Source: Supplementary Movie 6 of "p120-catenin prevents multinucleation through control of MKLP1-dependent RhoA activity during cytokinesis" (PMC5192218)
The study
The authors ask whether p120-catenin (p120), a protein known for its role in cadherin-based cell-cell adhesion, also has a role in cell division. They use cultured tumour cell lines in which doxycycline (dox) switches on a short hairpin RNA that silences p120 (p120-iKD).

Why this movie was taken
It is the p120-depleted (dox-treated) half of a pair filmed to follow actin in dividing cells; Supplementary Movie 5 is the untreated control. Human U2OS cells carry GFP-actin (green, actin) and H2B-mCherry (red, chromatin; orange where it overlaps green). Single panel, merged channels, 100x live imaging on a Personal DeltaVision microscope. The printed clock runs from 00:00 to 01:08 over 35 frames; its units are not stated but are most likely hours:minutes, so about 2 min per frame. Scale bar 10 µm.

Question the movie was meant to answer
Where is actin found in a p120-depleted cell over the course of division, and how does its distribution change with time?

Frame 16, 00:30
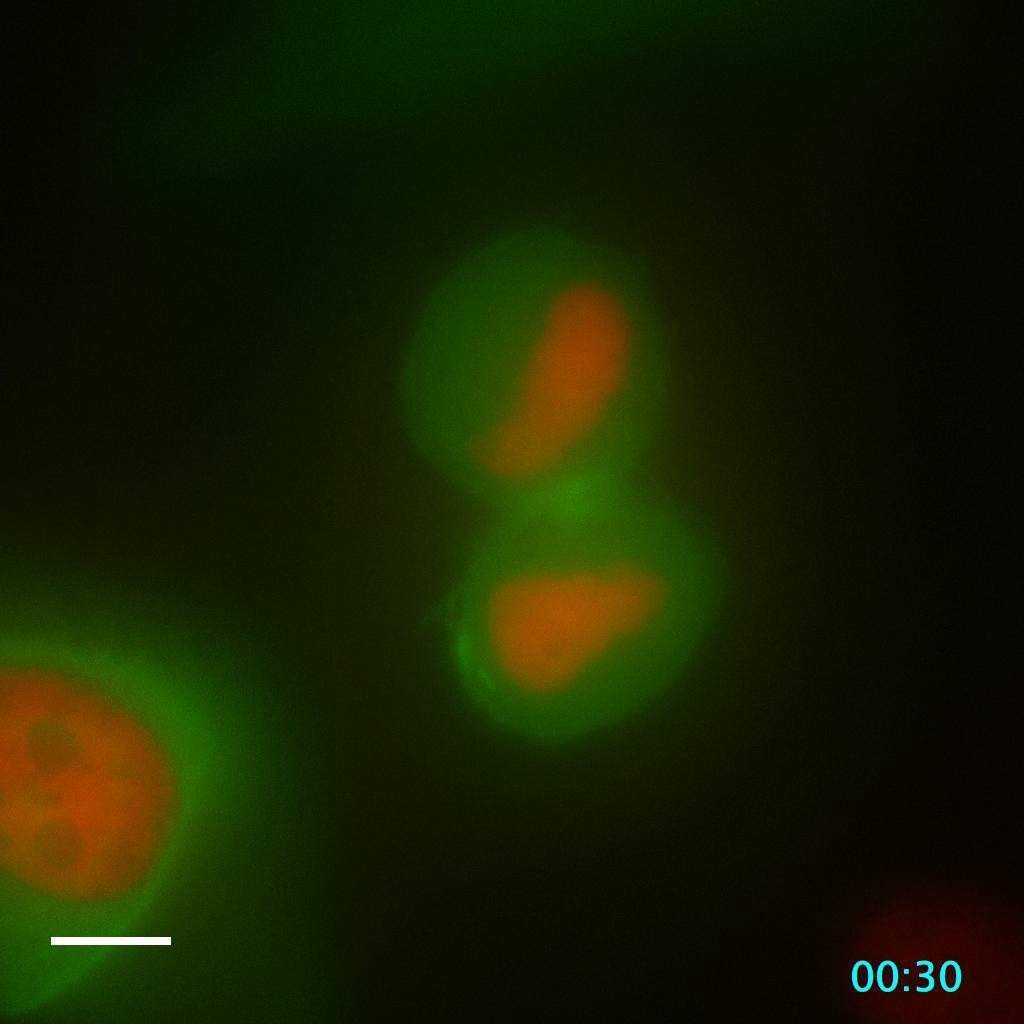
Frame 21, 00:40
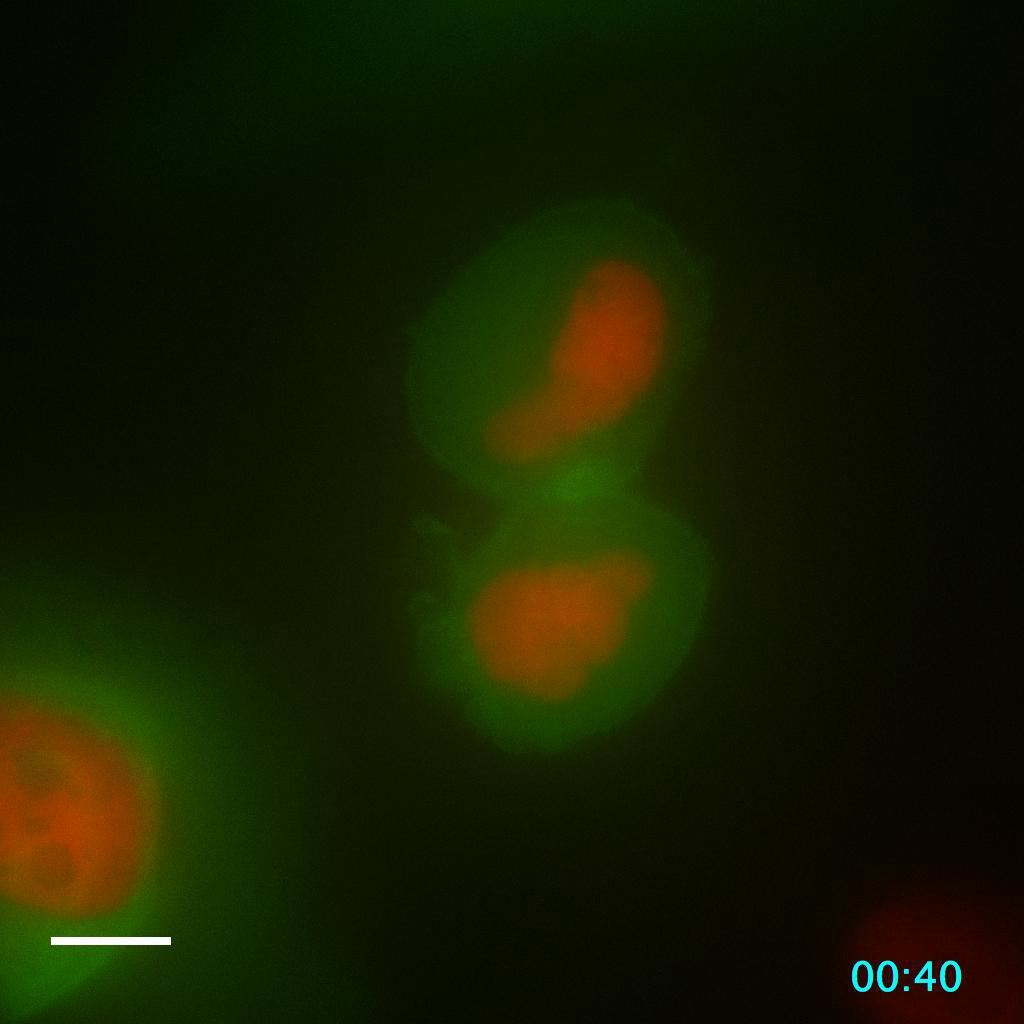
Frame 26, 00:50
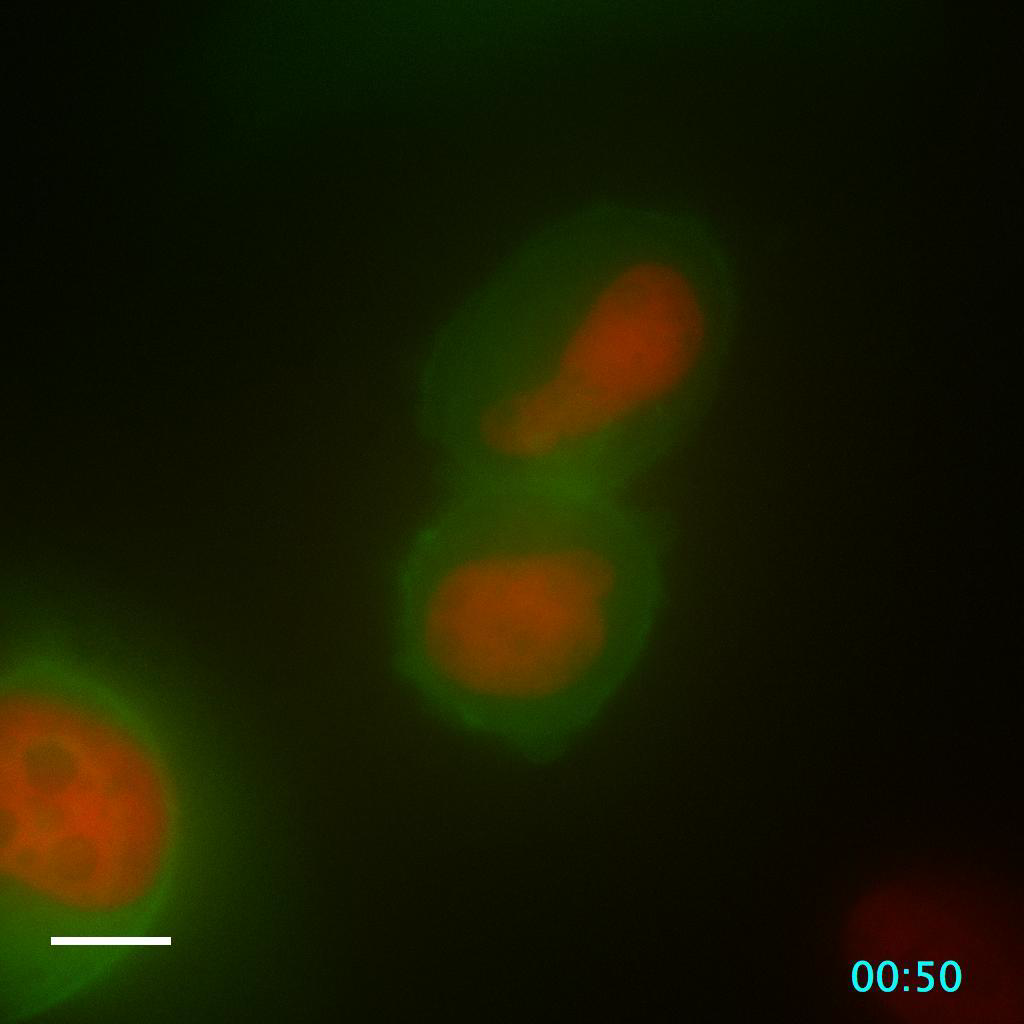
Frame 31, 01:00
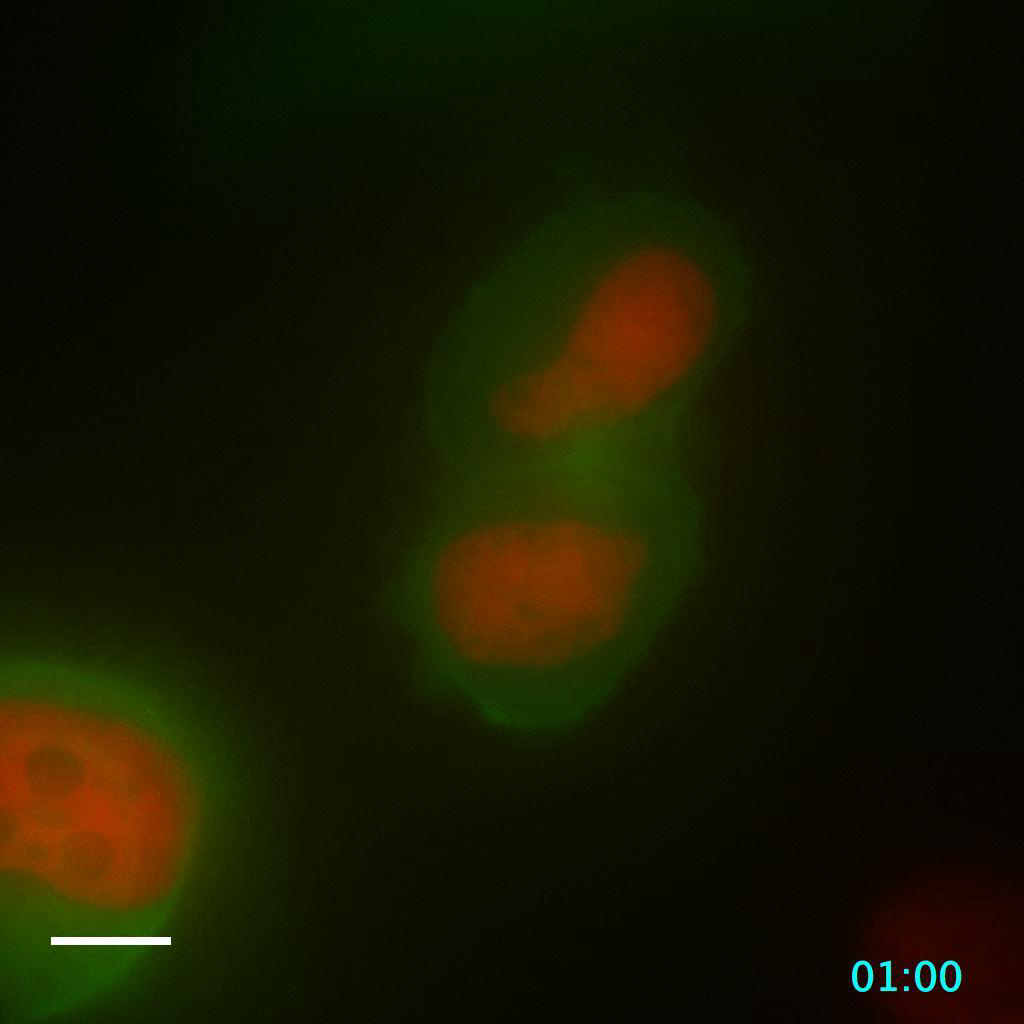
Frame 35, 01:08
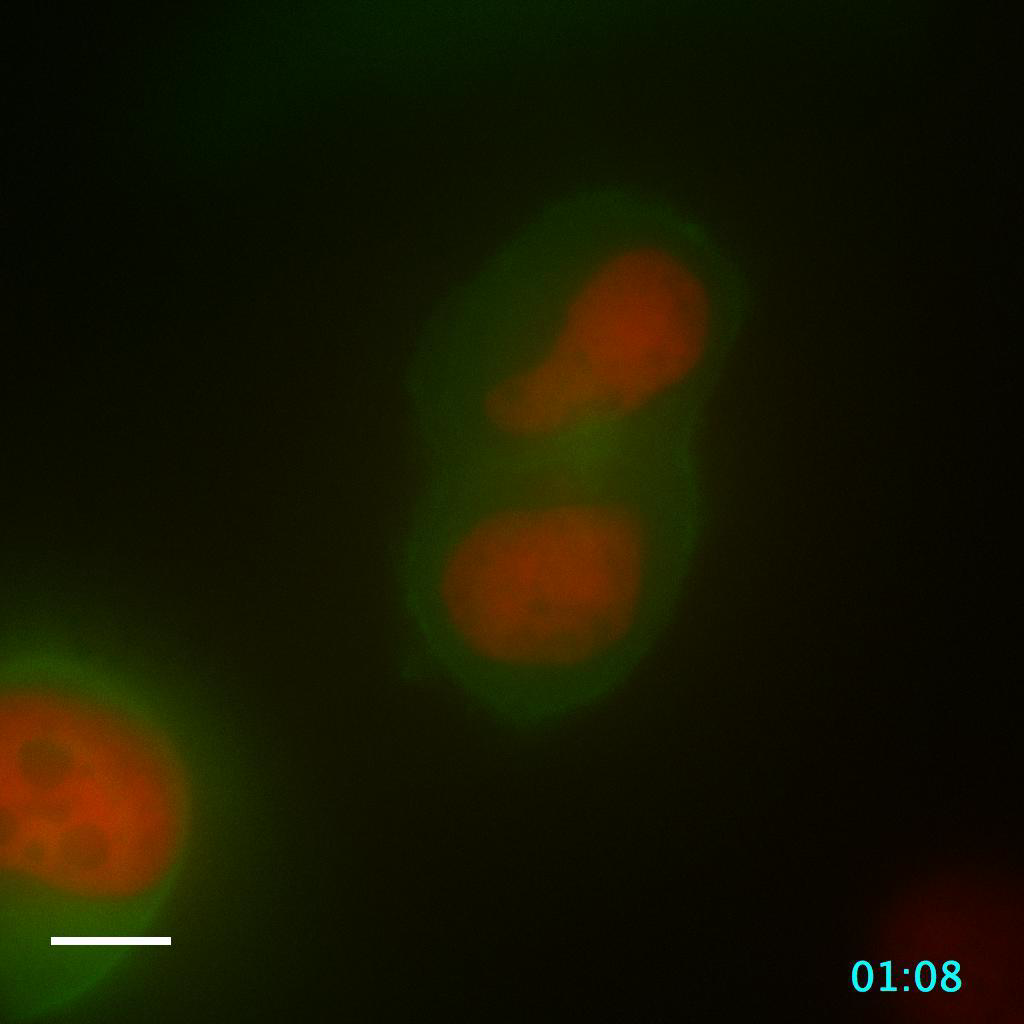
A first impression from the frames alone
The furrow outline opens while equatorial actin stays and the nuclei move slightly closer. Seen: the neck stalls for about 20 min, then widens from frame 26 until the outline is one smooth elongated body holding two nuclei. A faint actin patch remains between them, and a thin line crosses toward a dent from about frame 31. Known: furrow regression gives binucleate cells, but daughters pressing together can look the same. Inference: actin may remain at the equator without being anchored well enough to the membrane to hold the furrow, so failure would come from weak anchorage rather than loss of actin. Continuity of the cytoplasm is not shown.

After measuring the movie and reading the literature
Dividing cell's waist fills out; control does too
In the one p120-depleted cell filmed for actin, the waist between the two new nuclei fills out late while an actin patch stays between them, but the one untreated cell does the same, so this change shows neither that division failed nor why.

Whether this cell failed to divide cannot be decided from the movie: there is no membrane marker, dye, midbody marker or depth, and it ends at 01:08. Everything below rests on one depleted and one control cell.

A dividing cell is drawn in at the waist by a ring of actin and myosin, and must hold that waist until the daughters separate. The first reader saw the waist open late with actin still between the nuclei, and suggested the actin was poorly fixed to the membrane.

The pixels bear out the description. The waist stays at about 15-18 µm in frames 12-25, then widens to about 23 µm by frame 35, matching the lobes; threshold outlines agree. The nuclei come nearly 3 µm closer and their gap halves, partly because they swell. Green fades everywhere, but the patch keeps about 1.5 times or more of the cytoplasmic signal. The crossing line is weak, convincing only in frames 33-35 and mainly on the left.

The interpretation does not follow, because the untreated cell in Movie 5 does the same. Its waist opens to about full lobe width, sooner; its nuclear gap falls from 9 to 3 µm, and actin is enriched between the nuclei while this happens. There a one-sided line to the dent and a ring-like central spot, probably a midbody, are plain. Spreading daughters can thus give a smooth outline without regression. That the control divided is inferred.

Three measurements lean the other way. The depleted nuclei approach more steadily, its patch does not fade relative to cytoplasm as the control's does, and the patch stays broader: 16-27 µm2 in 20 of 20 frames, against 8-15 in 12 of 13 late control frames. The last could mean that no midbody formed. Dimming the control does not mimic it, but half a micrometre to one micrometre of blur does, and a contrast index does not separate the cells. I hold it as a lead only. True failure is about even odds, mostly from the paper's general result; weak anchorage as its cause is unlikely and untested.

The paper already reports failure, binucleation and prolonged late mitosis after p120 loss. For this pair it discusses actin oscillations away from the furrow, and Supplementary Figure 3d stops at t=12. It proposes p120 as a scaffold between ring and central spindle. Blebbing, late regression and daughter reunion through weak membrane-actin anchorage are published for CLIC4/CLIC1 loss, and unstable furrows for poorly membrane-bound anillin. What remains new is small: late retention of equatorial actin in one p120-depleted cell.

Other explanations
1. True furrow regression to a binucleate cell (about 50%, including 3). For: the paper reports failure and binucleation after dox; outline neck never below about 15 µm; no evident midbody; nuclei approach. Against: faint crossing line in frames 33-35; same opening in the control, whose outline also never goes below 16.5 µm; movie ends at 01:08. Needed and not possible: dye transfer, membrane in 3D, longer follow-up.
2. Two daughters pressed together or still joined by a bridge (about 45%). For: late line, control precedent. Against: weak line, no midbody seen. A line may also be remnant furrow actin.
3. Weak membrane anchorage of equatorial actin as the cause, a special case of 1 (about 8%). For: retained actin in a regressing furrow is what it predicts; p120 co-precipitates with anillin. Against: actin retained while the neck opens is also seen in the control; the paper's mislocalised RhoA and contractility explains failure without it. Mechanism untested.
4. Artefact (under 5% for the opening). Bleaching is strong but should hardly affect edge-based widths or ratios. Widefield overlap and cell thickness may inflate the patch ratio.

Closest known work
Nearest: PMC6933522 (opened, passages): CLIC4/CLIC1 double knockout; Lifeact movies show abnormal polar blebbing, then late furrow regression, reunion of daughters and multinucleation, attributed to weak membrane-actin anchorage. Same shape sequence and same idea; different genes, and scored over many divisions. Left as new here: only that p120-depleted equatorial actin stays enriched late, in 1 cell.
PMC5192218 (opened): source; failure and binucleation after p120 loss, ring-to-spindle scaffold proposed; late actin not described.
PMC5230765 (opened, passages): anillin poorly recruited to membrane gives unstable, oscillating furrows; anillin, not p120.
PMC5691081 (opened, passages): anillin depletion gives about 80% binucleate cells; anillin joins actin, myosin and septins to membrane.
PMC12886786 (opened, passages): septins described as anchoring the ingressed furrow against regression; PIPKIγ loss impairs midbody tethering.
PMC3758542 (search summary only): Syndapin couples membrane and ring in fly cells.

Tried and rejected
Threshold neck widths are inflated by blur; edge-gradient widths were used, with the same trend. A straight-line ridge score gave 0.019-0.036 in all depleted frames, because lobe edges can enter the window, so it could not date the line; replaced by a path test with polar null and the control as positive case. Raw patch fading was rejected as actin loss because cytoplasm fades with it. Patch compactness as evidence of a missing midbody was tested again with dimmed and blurred control: brightness is excluded as the cause, defocus is not, and the contrast index does not separate the cells, so I lowered that claim. Movies 2 and 4 were not scored for a neck (neighbour overlap; 190 px wide, no actin channel).

